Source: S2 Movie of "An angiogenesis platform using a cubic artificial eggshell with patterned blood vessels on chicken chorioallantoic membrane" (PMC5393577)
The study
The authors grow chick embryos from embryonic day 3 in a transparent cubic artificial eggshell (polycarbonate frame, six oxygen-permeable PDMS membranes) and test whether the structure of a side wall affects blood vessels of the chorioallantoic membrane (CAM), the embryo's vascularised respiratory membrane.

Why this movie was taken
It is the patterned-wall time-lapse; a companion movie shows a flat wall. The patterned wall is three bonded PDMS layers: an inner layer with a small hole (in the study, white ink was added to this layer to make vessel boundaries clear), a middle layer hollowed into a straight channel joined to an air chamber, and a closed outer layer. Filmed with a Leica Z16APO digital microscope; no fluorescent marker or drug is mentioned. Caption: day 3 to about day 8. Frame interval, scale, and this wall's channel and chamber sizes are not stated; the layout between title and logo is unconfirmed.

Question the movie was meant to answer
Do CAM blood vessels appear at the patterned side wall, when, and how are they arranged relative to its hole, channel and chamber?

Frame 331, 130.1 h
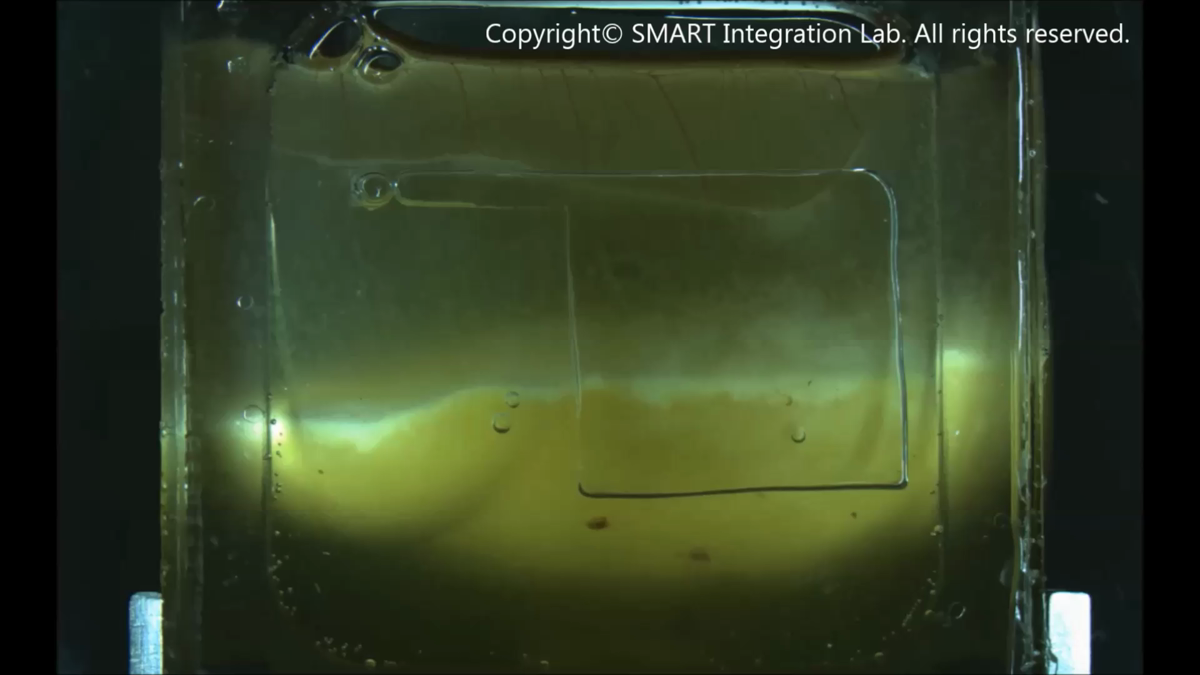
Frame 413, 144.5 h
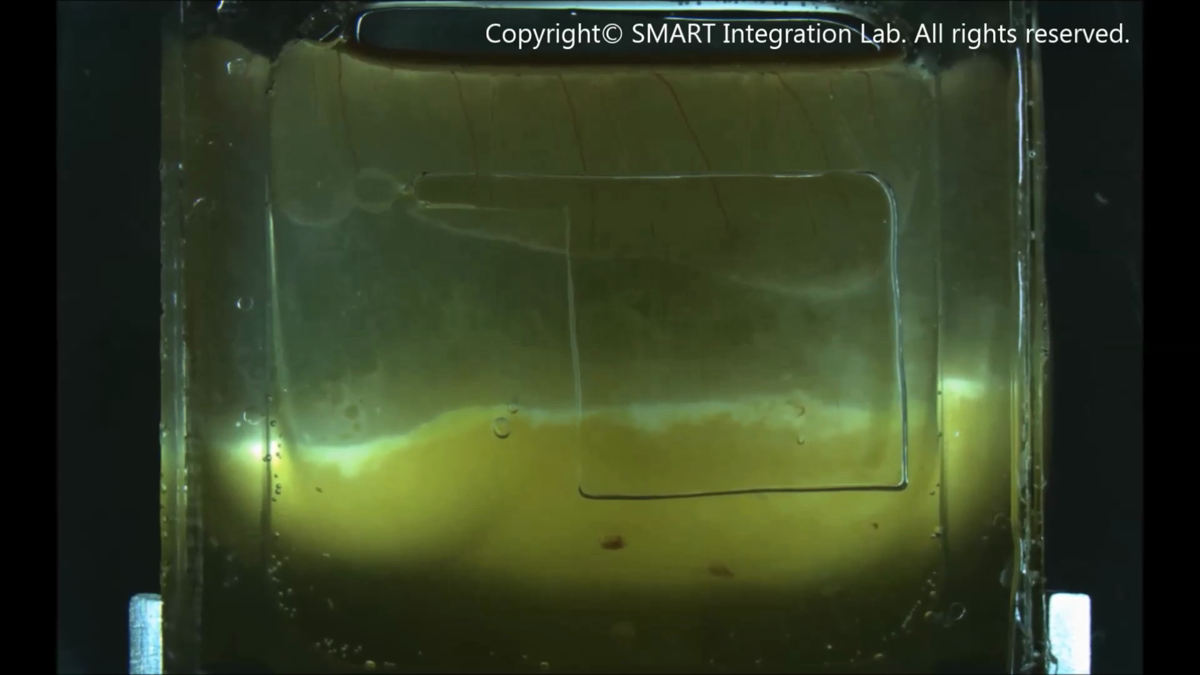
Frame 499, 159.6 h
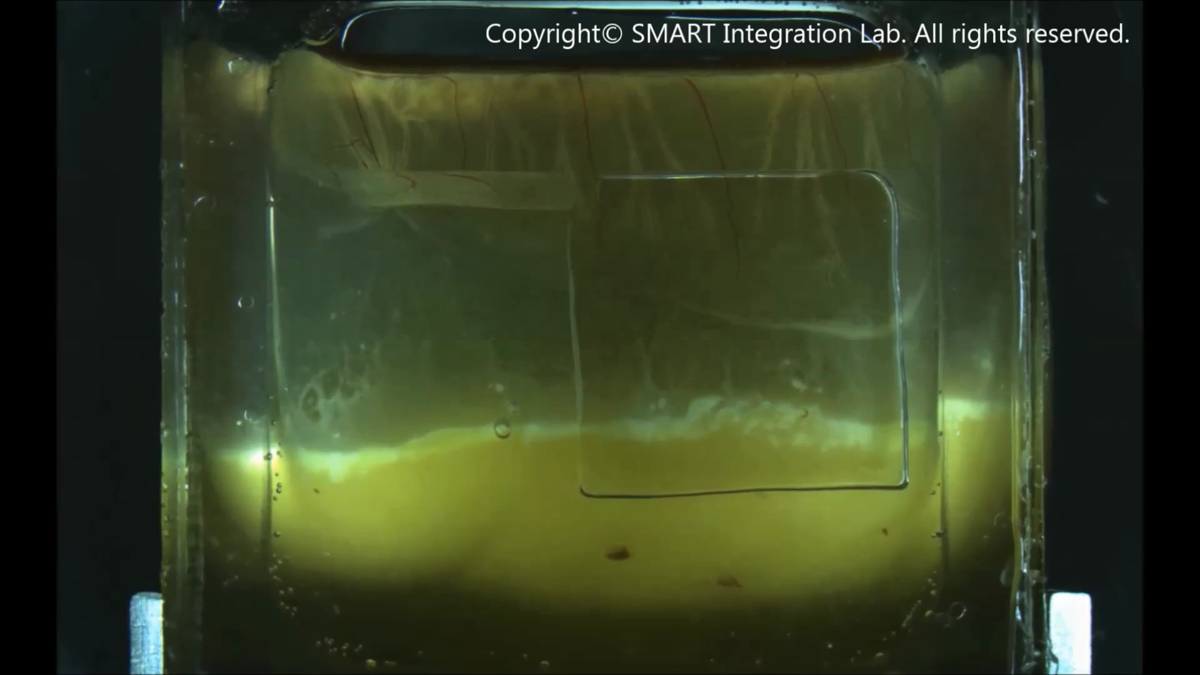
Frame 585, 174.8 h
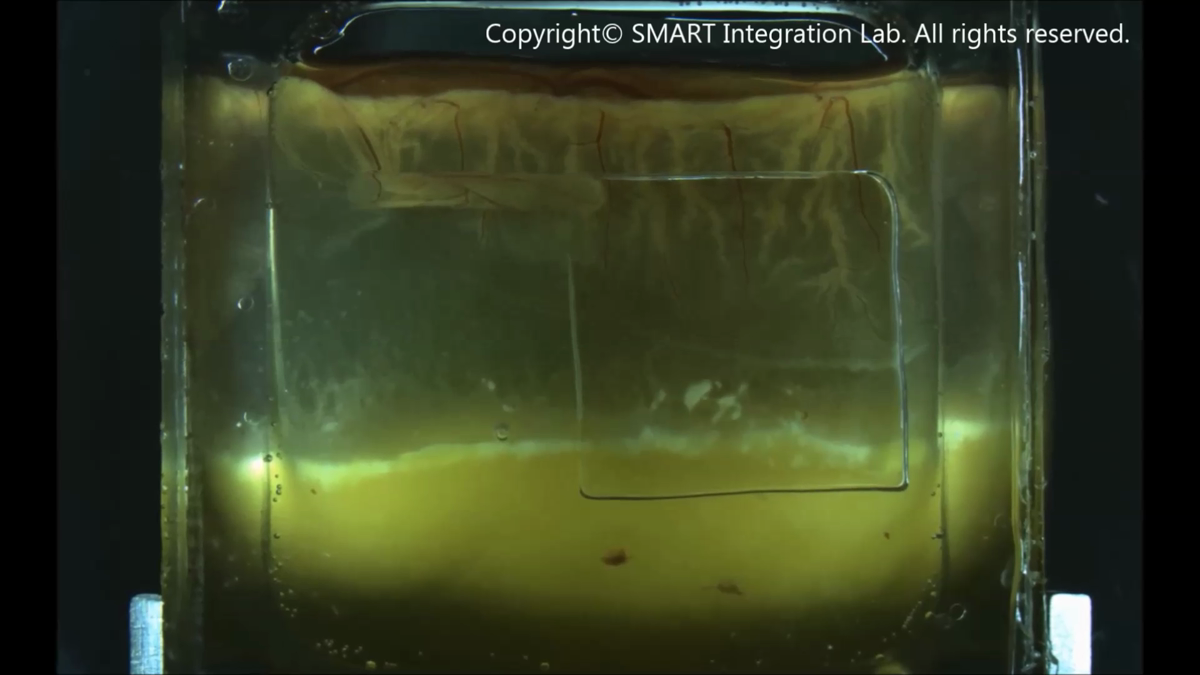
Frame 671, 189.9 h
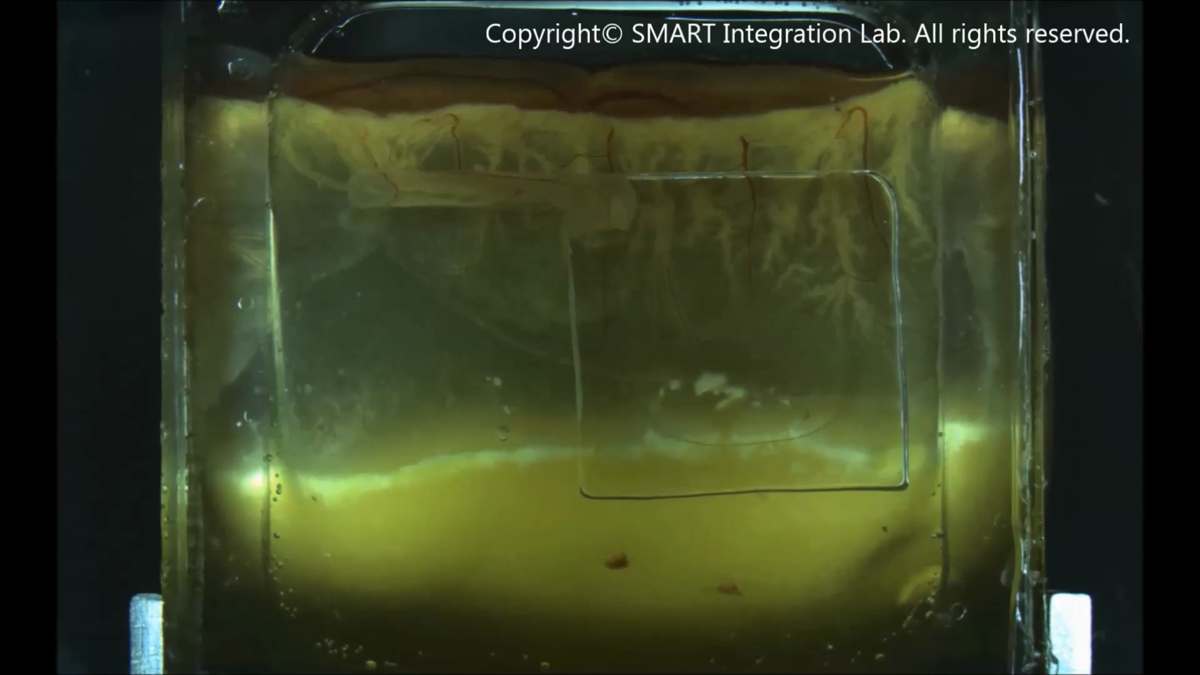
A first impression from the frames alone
Existing vessels are carried through the hole and aligned by confinement of the membrane. Seen: the membrane edge notches and a pale ring forms at the hole. A tongue then enters, vessels beside the hole swing into a fan, and vessels on the tongue travel inward lengthwise while its tip slows. Inference: the patterned vessels arise mainly by herniation of an already vascular sheet, not by new sprouts following the channel. That is a different route to vessel patterning from oxygen- or VEGF-guided growth, though later remodelling inside the tongue is possible.

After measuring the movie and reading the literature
Suction drags existing vessels through a small hole
In one chick embryo, vessels already present in the membrane were carried through a small hole with the membrane itself, an entry the authors had already explained by suction; how a thin vessel later came to show near the front is unresolved.

Do vessels grow along the channel, or is membrane that already carries them dragged in? This movie, one embryo, answers that for the entry phase. It cannot test the force, because no pressure was recorded, nor exclude fine sprouts, because nothing is labelled.

The membrane edge slides past the hole and is held there as an inverted V; a pale ring becomes a tongue. Of 204 trackable patches inside the tongue, 173 moved inward by at least 3 pixels, against none of 93 on wall lines. All three vessel landmarks followed were carried. The first kept 70-75 pixels behind the tip while both moved about 80 pixels. The second was tracked from the hole for about 147 pixels. The third began outside as a loop that slid to the hole and was drawn in. Patches beside the hole converged on it, 10 of 11 on the left and 10 of 15 on the right; the flat wall shows no such fan. The reader's own refutation, branch points fixed to the wall with tips extending, did not occur.

Some results limit the reading. Thirty-one tongue patches did not advance. Patches just below the channel were mixed. Only one of three landmarks aligned clearly, from 65 to 18 degrees by frame 493, as towing would produce; another stays transverse, and the authors saw straight vessels only at 500 micrometres or less. So 'aligned by confinement' is too strong. During frames 541-567, 39 of 39 patches behind the front advanced but only 1 of 11 in the front did, so the front was shortened. It had no visible vessel at entry, and a thin line shows near the tip by about 597-637. Shortening, filling, growth or contrast could each contribute; the contrast test did not support steady extension. The abrupt appearance of vessels at frame 451 is a compression refresh.

Suction is inferred from the air meniscus retreating ahead of the tongue and from the paper's pressure and chamber-volume experiments.

The idea is already in the source paper: tissue was sucked in, vessels came as part of its mesodermal layer, and vessel growth at the front did not lead the invasion. That displaced CAM vessels can pass for new growth is also in print, for contraction. What remains new is landmark tracking in one movie and the stall with front shortening. The finding is real but largely explained.

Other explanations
(a) Sprouts leading down the channel. Predicted: branch points fixed to the wall, tips advancing on A's vessel-free gap. Found: B and C travel, and A's gap is constant at 70-75 px during fast entry. About 0.03 as the main cause of entry; sprouts too thin to resolve are not excluded.
(b) Vessel extension, filling or better contrast near the front after entry. For: a thin line near the tip by about frames 597-637. Against: the tissue shortening measured in a check brings A closer to the tip without growth; column contrast raised only at frame 631 and not held at 661; near codec refreshes. Some real extension or filling 0.5; true sprouting 0.2.
(c) Push from membrane growth rather than suction. For: 39/39 rear and middle patches advance while the front stalls. Against: leading air meniscus, pressure experiments. Sole cause 0.07; contributor during the stall 0.35.
(d) Cell contraction at the hole. Gives a fan but not the tongue and meniscus; 0.05.
(e) Drift, refocus or codec artefact. Wall 0/93; below 0.02. It does explain the sudden visibility at 451.

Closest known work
PMC5393577 (source, opened): nearest known. Same mechanism, from pressure tests, histology and daily areas; left as new here is only landmark tracking in one movie and the order of stall and front shortening.
PMC3496524 (Kilarski 2012, opened by keyword): CAM contraction towards an irritant gives a spoke-wheel of existing vessels that 'mistakenly might be interpreted as new vessels growing'; tissue contraction shown by relocated eggshell fragments. Same passive displacement; different force, no channel. It cites Kilarski 2009 Nat Med, not opened.
PMC4359160 (Egg-in-Cube 2015, not opened, search abstract): same eggshell; per the source paper, oxygen-permeability patterning.
PMC11198391 (not opened, abstract): external flow over the CAM alters vessel organisation; no herniation mentioned.
PMC8669669 (not opened, abstract): non-sprouting remodelling in CAM, possible model for a later phase.

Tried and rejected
Automatic tip edge: unreliable before 451, jumps ahead at 481, fails at 671; hand readings used for the fast phase. Redness kymographs dominated by codec blocks. Front column contrast inconclusive and partly against vessel extension. Backward track of C before about 540 sat on a fixed feature. Vertical shifts of wall lines aperture-limited. Angle of A after 493 unreliable. Tracks starting outside the mouth at x = 600 in a check moved with the tissue edge and were not used as a wall control. Intervals in a check were kept between 30-frame refreshes, except that the 455-471 interval gave only 5 usable patches. No micrometre values: this wall's scale is not stated. Literature limited to 8 searches.

